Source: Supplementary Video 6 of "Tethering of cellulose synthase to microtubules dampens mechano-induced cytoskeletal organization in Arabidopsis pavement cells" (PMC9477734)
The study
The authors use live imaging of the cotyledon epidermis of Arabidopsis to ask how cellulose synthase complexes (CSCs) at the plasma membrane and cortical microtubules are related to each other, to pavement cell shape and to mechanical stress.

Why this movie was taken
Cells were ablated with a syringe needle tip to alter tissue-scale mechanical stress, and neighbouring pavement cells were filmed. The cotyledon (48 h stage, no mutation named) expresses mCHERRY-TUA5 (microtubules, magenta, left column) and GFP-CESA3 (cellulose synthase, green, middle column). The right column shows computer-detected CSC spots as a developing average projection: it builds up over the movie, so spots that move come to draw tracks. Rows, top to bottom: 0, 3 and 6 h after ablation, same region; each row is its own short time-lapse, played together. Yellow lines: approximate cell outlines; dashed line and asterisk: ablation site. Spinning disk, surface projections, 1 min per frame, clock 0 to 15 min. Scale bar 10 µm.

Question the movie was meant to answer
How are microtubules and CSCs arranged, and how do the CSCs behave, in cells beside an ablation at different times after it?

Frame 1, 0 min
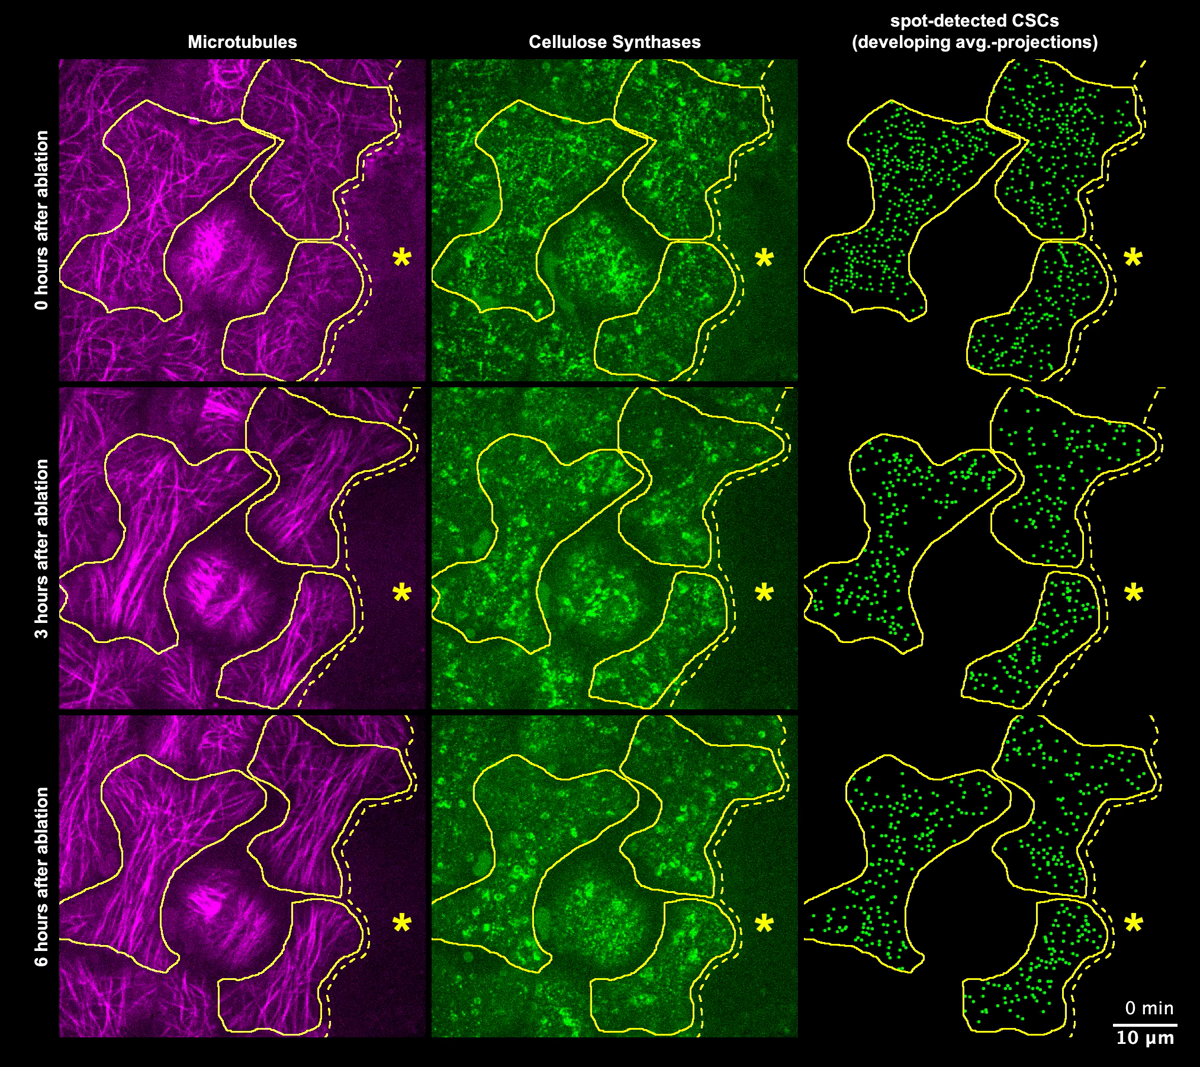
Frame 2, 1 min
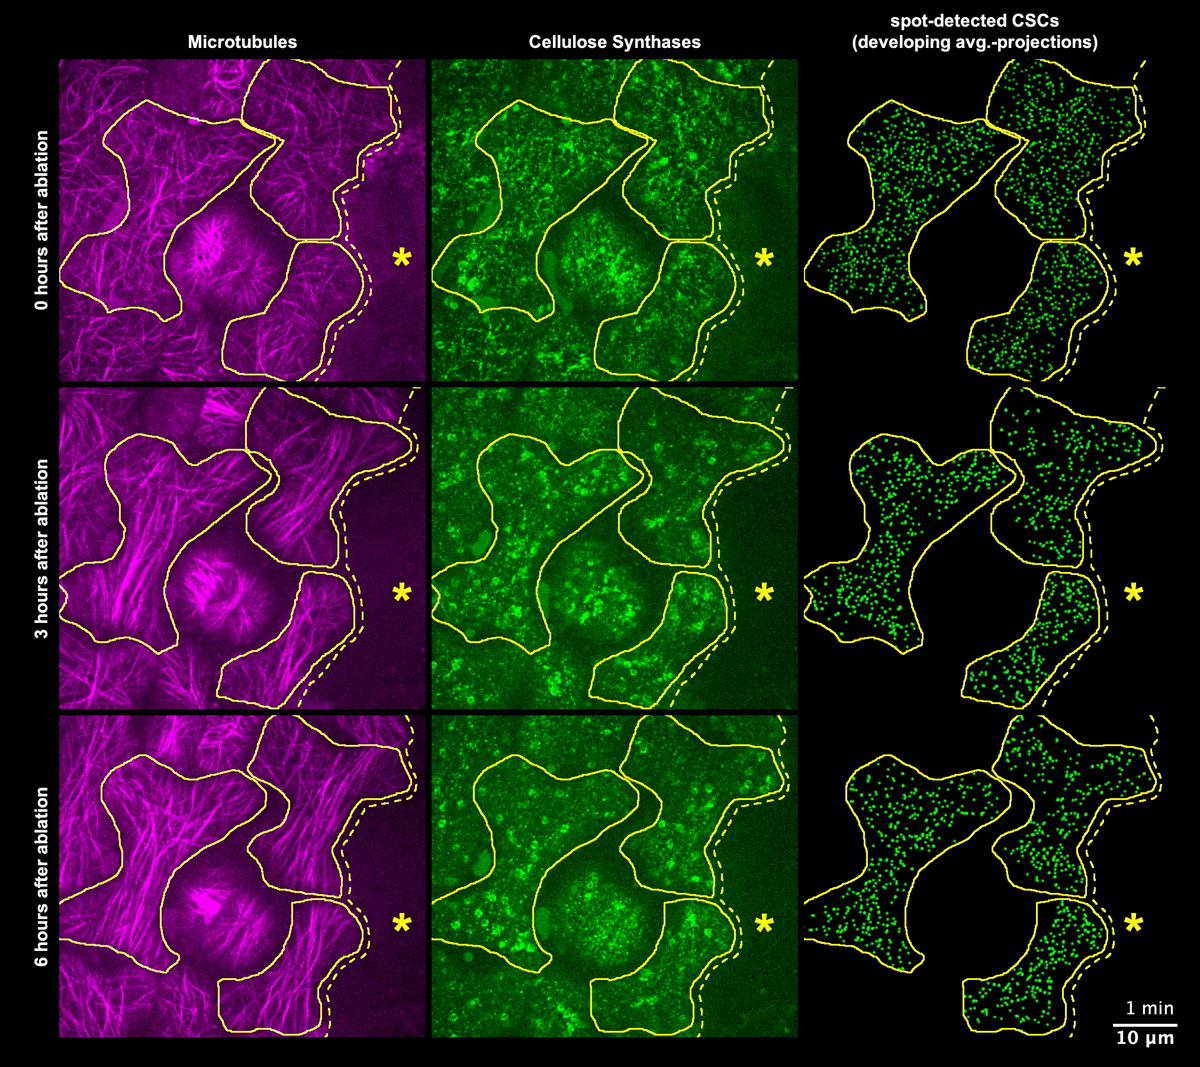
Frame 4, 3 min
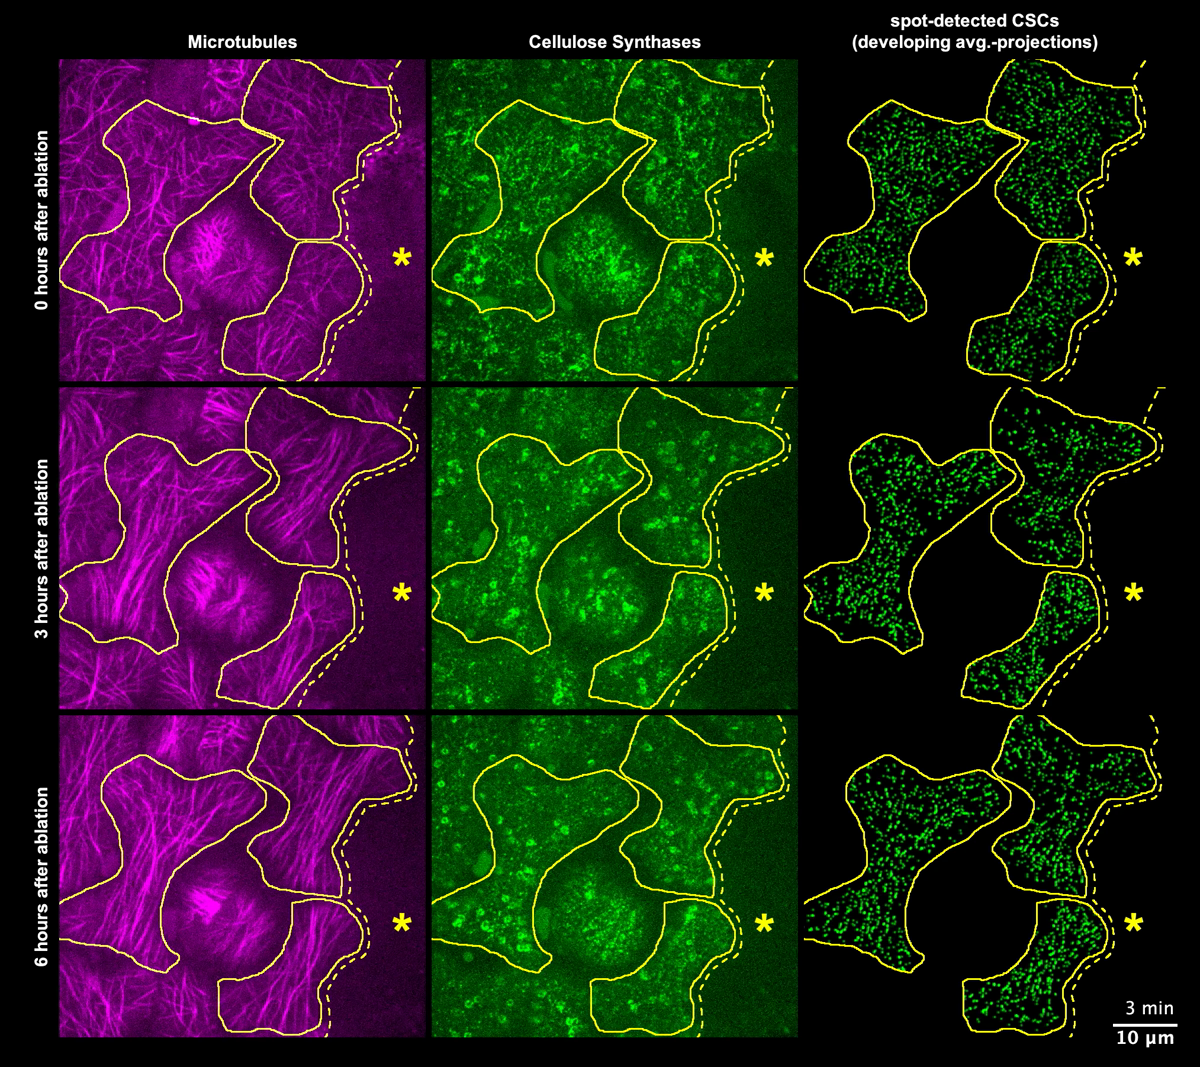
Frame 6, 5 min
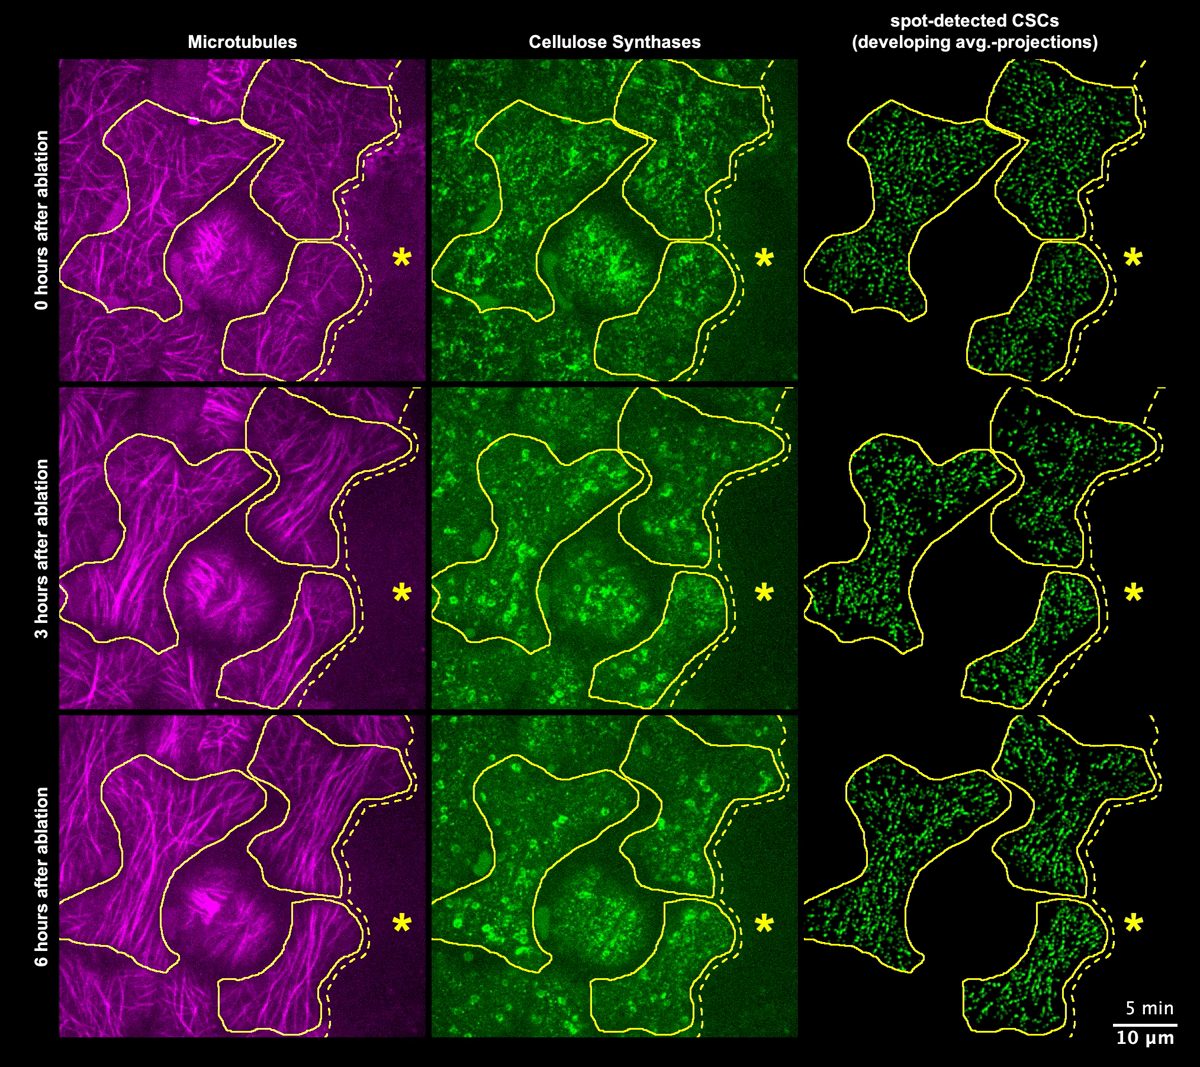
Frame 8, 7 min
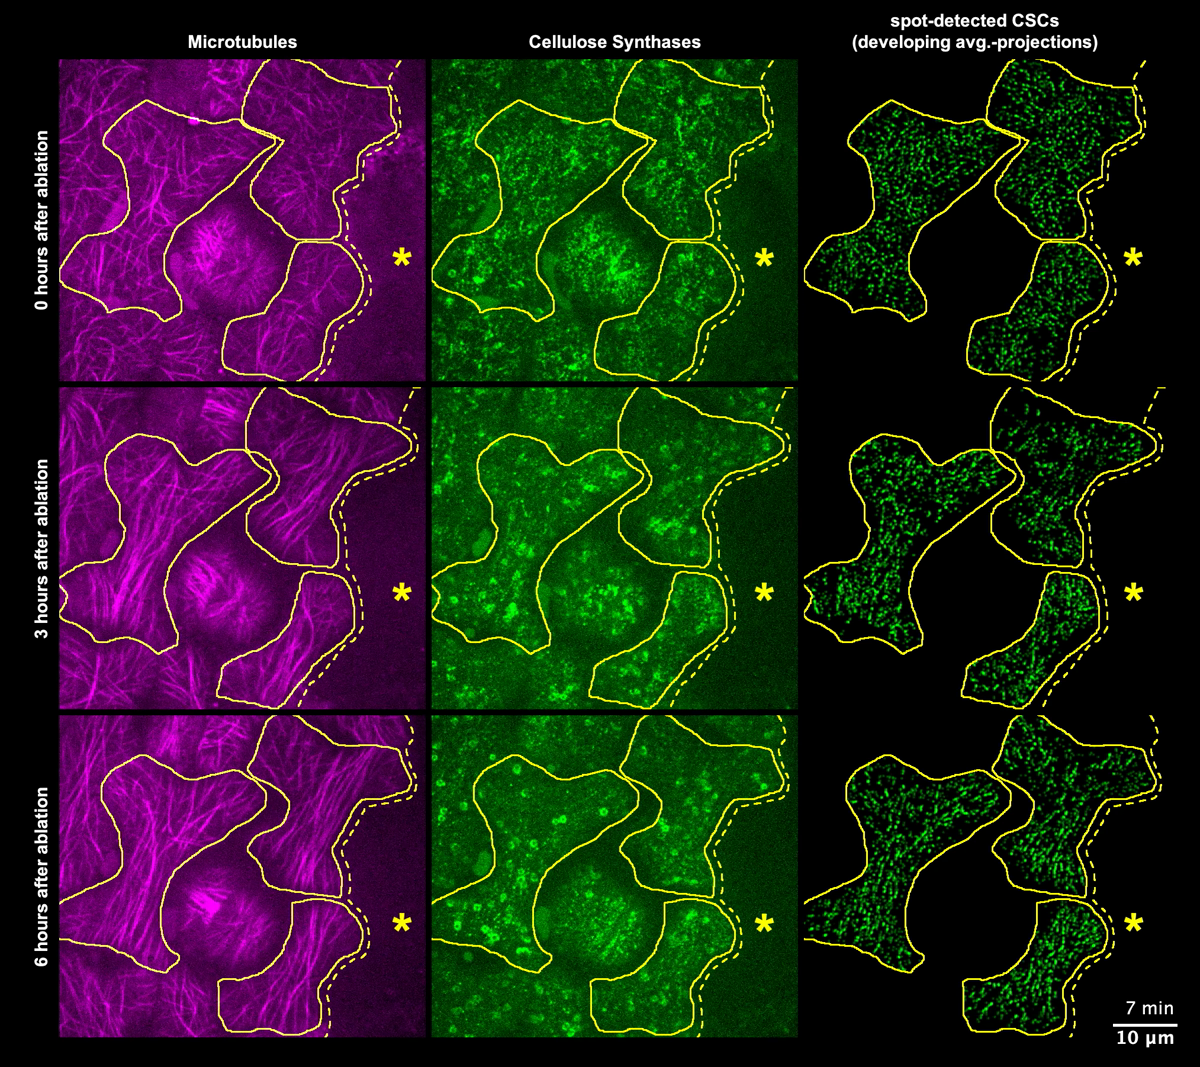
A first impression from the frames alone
CSCs beside a fresh wound stop moving but stay in place at high density. In the frames, most CESA3 puncta at 0 h hold their positions from about 3 min to the end and leave sharp dots, while puncta in the same cells at 3 and 6 h draw short dashes. Detected spots are denser at 0 h. CSC movement is generally attributed to glucan polymerisation, so persistence without movement suggests that synthesis is paused without rapid internalisation. Many known stresses and inhibitors clear CSCs from the membrane instead. A reversible pause, caused by sudden tension change, loss of turgor, calcium or another wound signal, would let cells wait for a new microtubule array before laying down wall. The cause is inference.

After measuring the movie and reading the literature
Cellulose-making complexes halt beside a fresh wound
In the one wounded leaf region shown, the complexes that make cellulose stop moving within minutes but stay at the cell surface, and many are moving again by three hours; the authors already report and plot this.

First, what is missing: these cells were not filmed before ablation, Movie 5 shows the same field, and synthesis, turgor and calcium were not measured. One field from one cotyledon is what the movies offer.

Within it, cellulose synthase complexes stop travelling but remain at the surface. I measured the raw channel, not the running average. In matched regions, 3 of 3 outlined cells are stiller at 0 h than at 3 or 6 h, as are 19 of 20 small blocks. At upper right the pattern correlates 0.73-0.88 across 3 min at 0 h, against 0.27-0.53 at 3 h; the lower-right cell differs less. Stillness builds up over about 3-5 min, so the film catches the stop itself. Five of five unablated cells in Movies 1, 3 and 4 stay mobile, 0.09-0.30 and flat, against 0.62 rising to 0.84 in Movie 5. Drift is negligible, and microtubules in the upper-right cell are no stiller at 0 h than at 3 h.

Some measurements cut the other way. All rows slow somewhat during filming, background correlation in this file is inflated, an unoutlined round cell is still nearly motionless at 6 h, and left-cell streaks at 6 h are no longer than at 0 h.

The finding belongs to the source paper. Its text says that foci 'abruptly stopped immediately after ablation' and gradually resumed, and Fig. 5 plots it: immobile foci rise from about 3% to about 63% at 15 min, then fall to about 18%, with one of four cotyledons hardly stalling.

The reader's 'high density' needs correction. Density at 0 h is near that of unablated 48 h cells (Fig. 1e); later rows are depleted, in 3 of 3 cells. So retention is short-term. Paused synthesis is a fair inference, since the drug DCB gives the same stop-in-place picture, but it is untested, as is any protective waiting period.

The cause remains open. The Discussion says ablation and compression both stop movement abruptly, yet Supplementary Fig. 7F shows about 10% immobile foci at 15 min of compression; age and loading differ. Golgi-sized bodies also slow clearly in 2 of 3 cells, ambiguously in the third, and that filter also picks up clumps of complexes. This hints at a wound or general injury response rather than tension alone, weakly. Filming complexes, a Golgi marker and calcium through ablation and stretching at one age would decide. The observation is already reported and plotted, so it scores low.

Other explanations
1. Artefact (drift, bleaching, frozen frames, averaging display). About 4%. For: inflated background correlation in the main file. Against: raw channel, drift 0.1 px or less, microtubules in the upper-right cell no stiller at 0 h than at 3 h, clean background in Movie 5.

2. Imaging or mounting slows movement. About 7% as sole cause, about 40% as a contributor. For: 3 and 6 h rows also slow within each film. Against: 0 h stillest in 3 of 3 cells; 5 of 5 unablated cells show no rise of fine correlation; compressed cotyledons show few early stalls.

3. General arrest of cell motility after injury. About 40%, undecided. For: Golgi-sized bodies in matched regions stay within 0.3 um over 1 min more at 0 h: upper right 0.59-0.72 against 0.18-0.39 at 3 h and 0.22-0.41 at 6 h; left 0.71-0.82 against 0.48-0.62 and 0.16-0.50. Against: in the lower-right cell the middle value is 0.49 at 0 h and 0.51 at 3 h, no difference; the filter also picks up clumps of complexes; some bodies still shift late; microtubules still change.

4. Mechanical tension alone. About 25%. For: the authors' reading. Against: compression gives about 10% stalls at 1/4 h, though at 96 h age and with different loading.

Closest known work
PMC9477734 (source, opened): the same observation, in the same movie, quantified by tracking in four cotyledons. Nothing in the reader's observation is left as new; the paper stresses later density loss and freed microtubules rather than a synthesis pause.

PMC3557698 (opened), nearest outside paper: review in which the inhibitor DCB stops CESA movement and makes it accumulate at the membrane, whereas isoxaben clears it. Same in-place arrest; the cause is a drug, not a wound.

PMC5768717 (opened): states that DCB immobilises CESA6 in Arabidopsis; in moss both inhibitors reduce movement. Drug.

PMC6161165 (abstract only): treats complex displacement as a measure of enzyme activity; no wounding.

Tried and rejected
Undoing the running average to get single-frame spots: failed in row 0 after about 8 frames (counts fell from 581 to 54). Structure-tensor coherence: did not separate first from last frame in any row. My first masks mixed different cells between rows (18 and the 'neighbours' and Golgi figures of); all row comparisons now use matched regions, and the hand-drawn left-cell values of a check are replaced. The first attempt at this failed part-way. Movie 1 gave 0.30 in a small patch and 0.15-0.20 over more of the cell; both are far below the 0 h field. Strict spot-staying in Movie 1: 0.09 against 0.03 shuffled; not comparable with averaged panels. Seven literature searches found no independent report of wound-induced arrest.

